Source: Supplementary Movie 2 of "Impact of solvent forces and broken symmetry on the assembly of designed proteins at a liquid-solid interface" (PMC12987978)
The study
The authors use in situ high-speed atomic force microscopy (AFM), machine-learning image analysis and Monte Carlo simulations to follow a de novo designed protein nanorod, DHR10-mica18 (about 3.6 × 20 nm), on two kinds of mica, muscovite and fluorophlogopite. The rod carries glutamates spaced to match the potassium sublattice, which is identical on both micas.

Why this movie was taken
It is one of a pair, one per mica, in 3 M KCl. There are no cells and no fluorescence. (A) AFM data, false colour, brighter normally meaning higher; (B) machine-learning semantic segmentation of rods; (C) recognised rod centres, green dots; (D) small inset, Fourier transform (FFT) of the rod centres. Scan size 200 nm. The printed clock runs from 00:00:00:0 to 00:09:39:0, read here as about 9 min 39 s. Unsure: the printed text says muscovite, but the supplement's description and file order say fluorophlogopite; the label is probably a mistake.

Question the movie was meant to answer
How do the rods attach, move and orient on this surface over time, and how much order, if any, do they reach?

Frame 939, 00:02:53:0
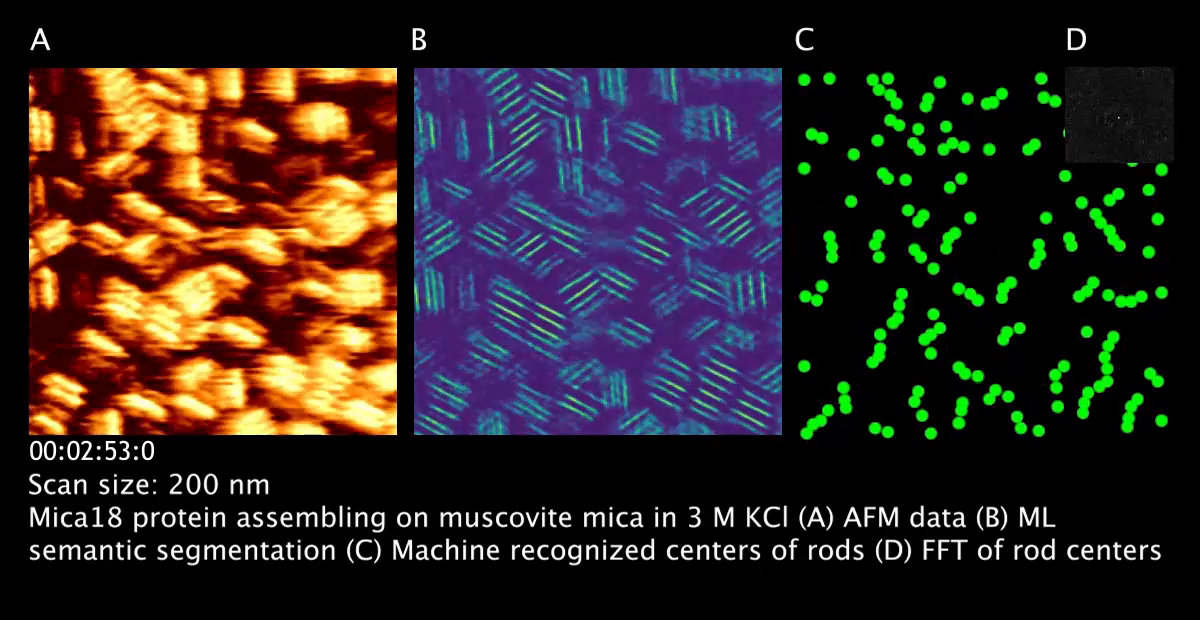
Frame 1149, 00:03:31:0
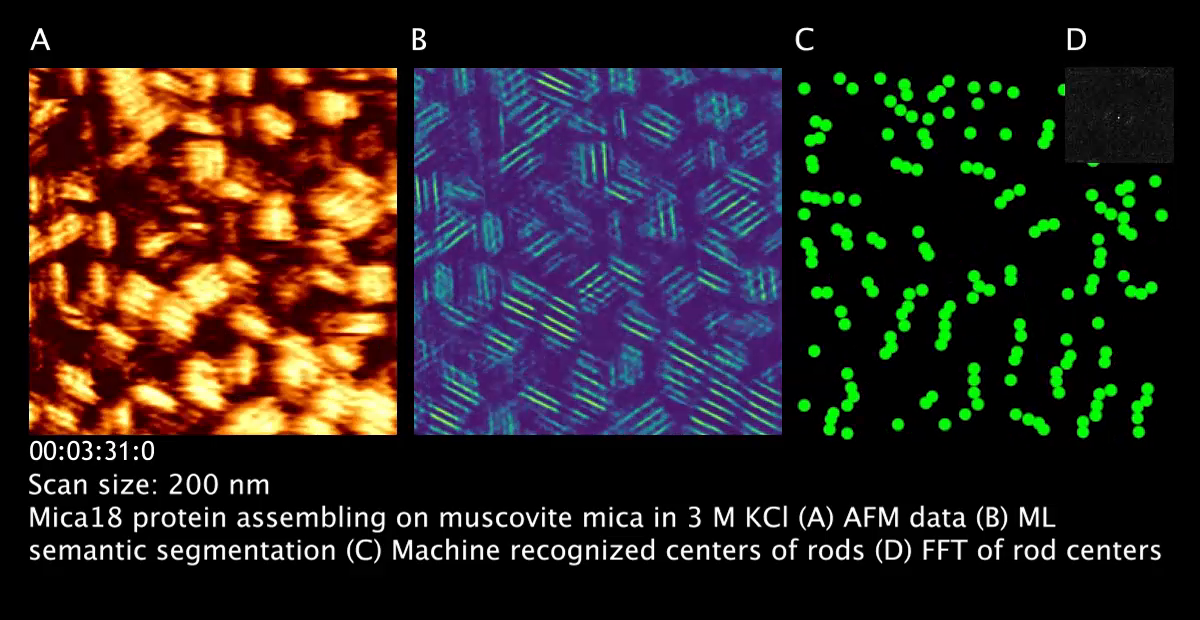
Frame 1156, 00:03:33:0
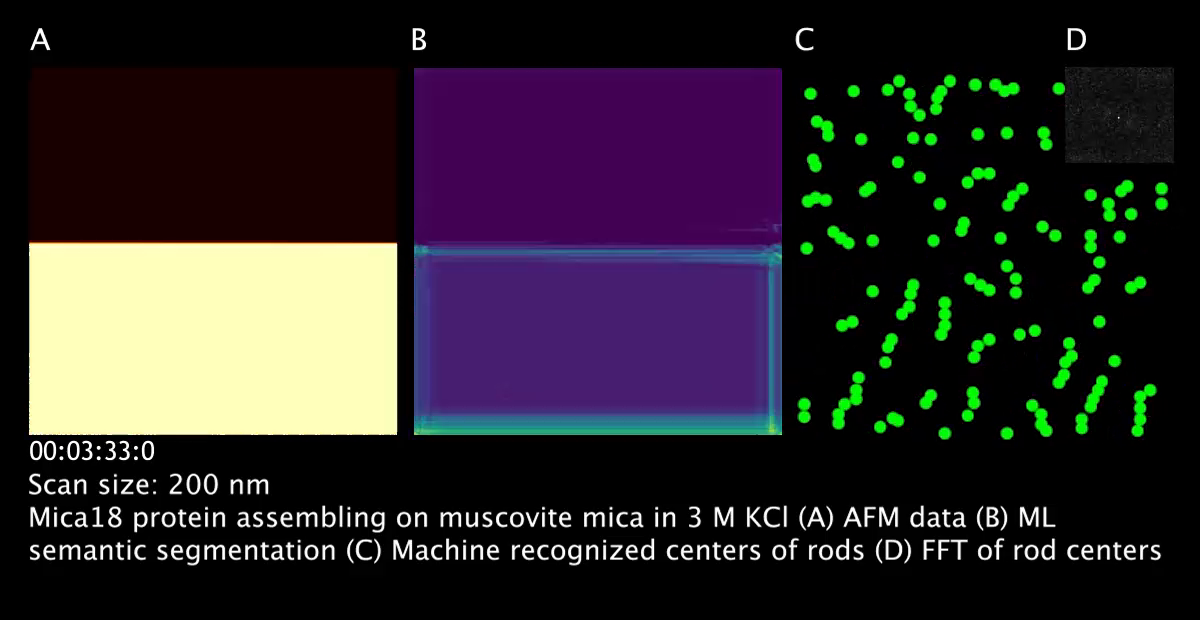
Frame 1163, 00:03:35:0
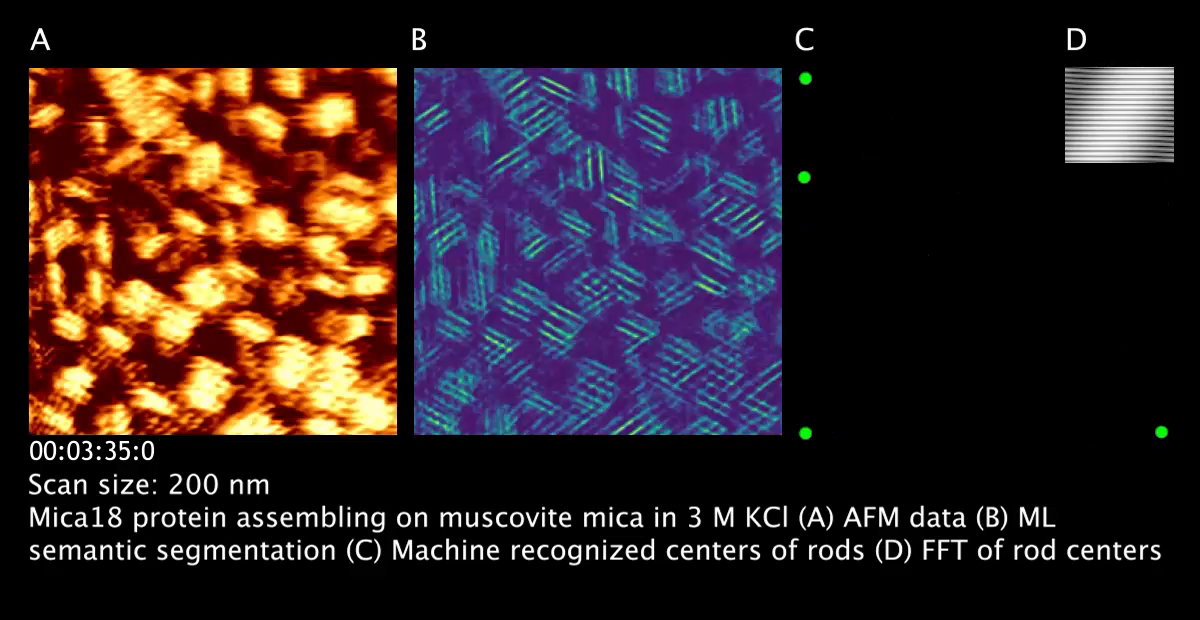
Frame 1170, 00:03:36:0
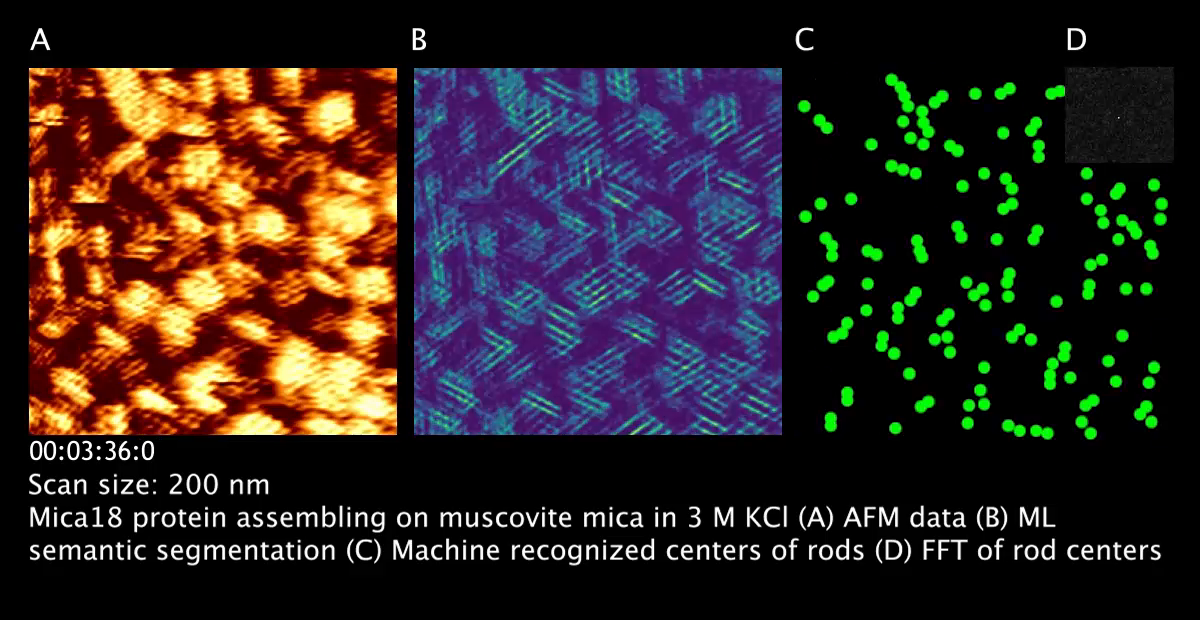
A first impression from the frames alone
A whole stack appears to slide along its own rod axis, then cannot be found twenty seconds later. Seen: at 3:18 a compact near-vertical stack stands right of centre. At 3:31 a similar stack lies about 16-17 nm further along the rods' own axis while the large island to its right and the V-shaped pair to its left keep their places, so scan drift cannot explain it. The notes report intermediate positions over about 4 s. By 3:51 I find no clear near-vertical stack there, although the signal break at 3:33 falls in between. Inference: rods may be coupled to one another more strongly than to the mica and glide as a raft along an easy axis of the potassium rows, in a weakly held state that may precede loss. The motion runs across the fast-scan lines, so sideways dragging by the tip is not the obvious cause, but pushing along the slow axis and rod-by-rod exchange remain possible. Single-rod attach, detach and rotate moves would not include this.

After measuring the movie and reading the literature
Two stacks of protein rods slid whole
In one movie of designed protein rods on mica, two side-by-side stacks each kept their shape while sliding along the rods' own direction, one by almost a full rod length and the other by about half a length and back; whether the imaging tip helped is not known.

What could not be tested comes first: there is one movie on this mica, scan direction and force are not reported, and raw heights are not available. So the motion is seen; its cause is not.

The motion itself holds up. A compact stack of near-vertical rods stayed put through nine sampled frames, then travelled about 18 nm along its own rods in three to four frames and stopped. It was caught half way with full length and width, and panel B shows three parallel lines at nearly the same sideways positions. Nearby objects moved 1.6 nm or less, and no frame is spliced there. It was not perfectly constant: apparent length dips and line counts vary between three and four.

A second stack, of about five or six rods on a tilted axis, shifted 8 to 10 nm along that axis, waited about four frames, and returned, while its neighbour stayed still. That makes two clear slides. Two further stacks moved 6 to 8 nm along their axes but also about 3 nm sideways, so they are only candidates.

A wider claim failed its check. Axial moves outnumber sideways ones 16 to 7, but most are single rods or irregular changes, and against time-shuffled controls treated the same way the difference is clear with one control (p = 0.0005) and not with the other (p = 0.07). A general axial preference is therefore not established.

Rods exchanging one by one explain a half-way, in-register stack poorly, and a slide that reverses even less well. Pushing by the tip remains open. The first slide ran along the slow scan axis shortly before tracking failed, and axial hits lean upward in the image ten to five. The second slide, tilted and reversible, argues against a simple push. Guidance by potassium rows and strong binding between rods are untested ideas. The idea that sliding precedes loss is not supported: the second stack returned and stayed. The first was followed, just after the signal break, by a tilted stack in its place that dwindled over several frames.

The printed clock appears to run about 1.75 times fast against Fig. 4, so the slide probably took six to seven seconds.

The paper names translation of rods but describes no stack slide in the text read, and Figs. 1, 4 and 5 and Supplementary Fig. 4 show none. Its simulation moves rods singly. The nearest other papers opened, on DNA origami, show patch reorganisation but no such slide in the passages read. The muscovite movie is too faint to judge.

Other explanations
1. Tip pushing, as a contributor (about 40%). Needed test: rotated scan or changed force; not available. For: event 1 moves along the slow axis, all one way, shortly before a tracking loss; axial hits lean upward 10 to 5. Against: event 1 was still for nine sampled frames, its neighbours stayed fixed, and event 2 ran along another axis and reversed.

2. Rod-by-rod exchange (about 12%). Needed test: raw scans at higher frame rate; not available. For: rods do exchange in this movie, the final shift is near one rod length, and line counts fluctuate between 3 and 4. Against: the whole stack is seen half-way in nearly the same sideways register, and event 2 goes out and returns.

3. Mistaken identity (about 8%). Against: intermediate positions with high correlation.

4. Drift or scanner distortion (under 2%). Tested: neighbours moved 1.6 nm or less.

5. Splice, blend or repeated frames (under 3%). Tested: no outlying frame differences between 1063 and 1147.

6. For the ending only: feedback loss and re-engagement (about 50%) or ordinary reorientation and desorption (about 50%). Not separable.

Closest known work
Nearest opened: PMC12987978 (source), same protein and movie, which names rod translation and domain mobility in general. Left as new: two tracked slides of intact stacks along their axis on f-mica.

PMC4560778 (opened, keyword passages): DNA origami on a lipid bilayer by high-speed AFM; lattices fuse through association and dissociation of monomers and small oligomers, and a monomer jumps into a defect. Same: mobile units and reorganising patches. Different: soft bilayer, no axial slide of a rod stack in the passages read.

PMC9268156 (opened, keyword passages): review of that work; monomers and multimers associate and dissociate. Same differences.

PMC12058615 and PMC6255864: abstracts only, not opened. Earlier papers on designed rods on mica were not returned by search and remain unchecked, so novelty is uncertain. Gliding of adsorbate islands in surface physics is recall only.

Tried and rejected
- My earlier statement that the search found event 1 blind: withdrawn. It was the positive control used to check the settings.
- My earlier Fisher p = 0.002: withdrawn; control not de-duplicated.
- Other hits as extra raft slides: viewed. Drift-corrected tracks of five leave 1639 and 2983 as weak; 1411 wanders without a lasting step; 1255 and 2731 change shape (correlation down to 0.68-0.73).
- An opposite slide of the upper-centre stack: zoom shows loss above and growth below.
- Drift and splices: excluded.
- Muscovite comparison: cannot show absence.
- Counting rods in panel A: failed through saturation; panel B used.
- One script gave no output and was rerun in parts.

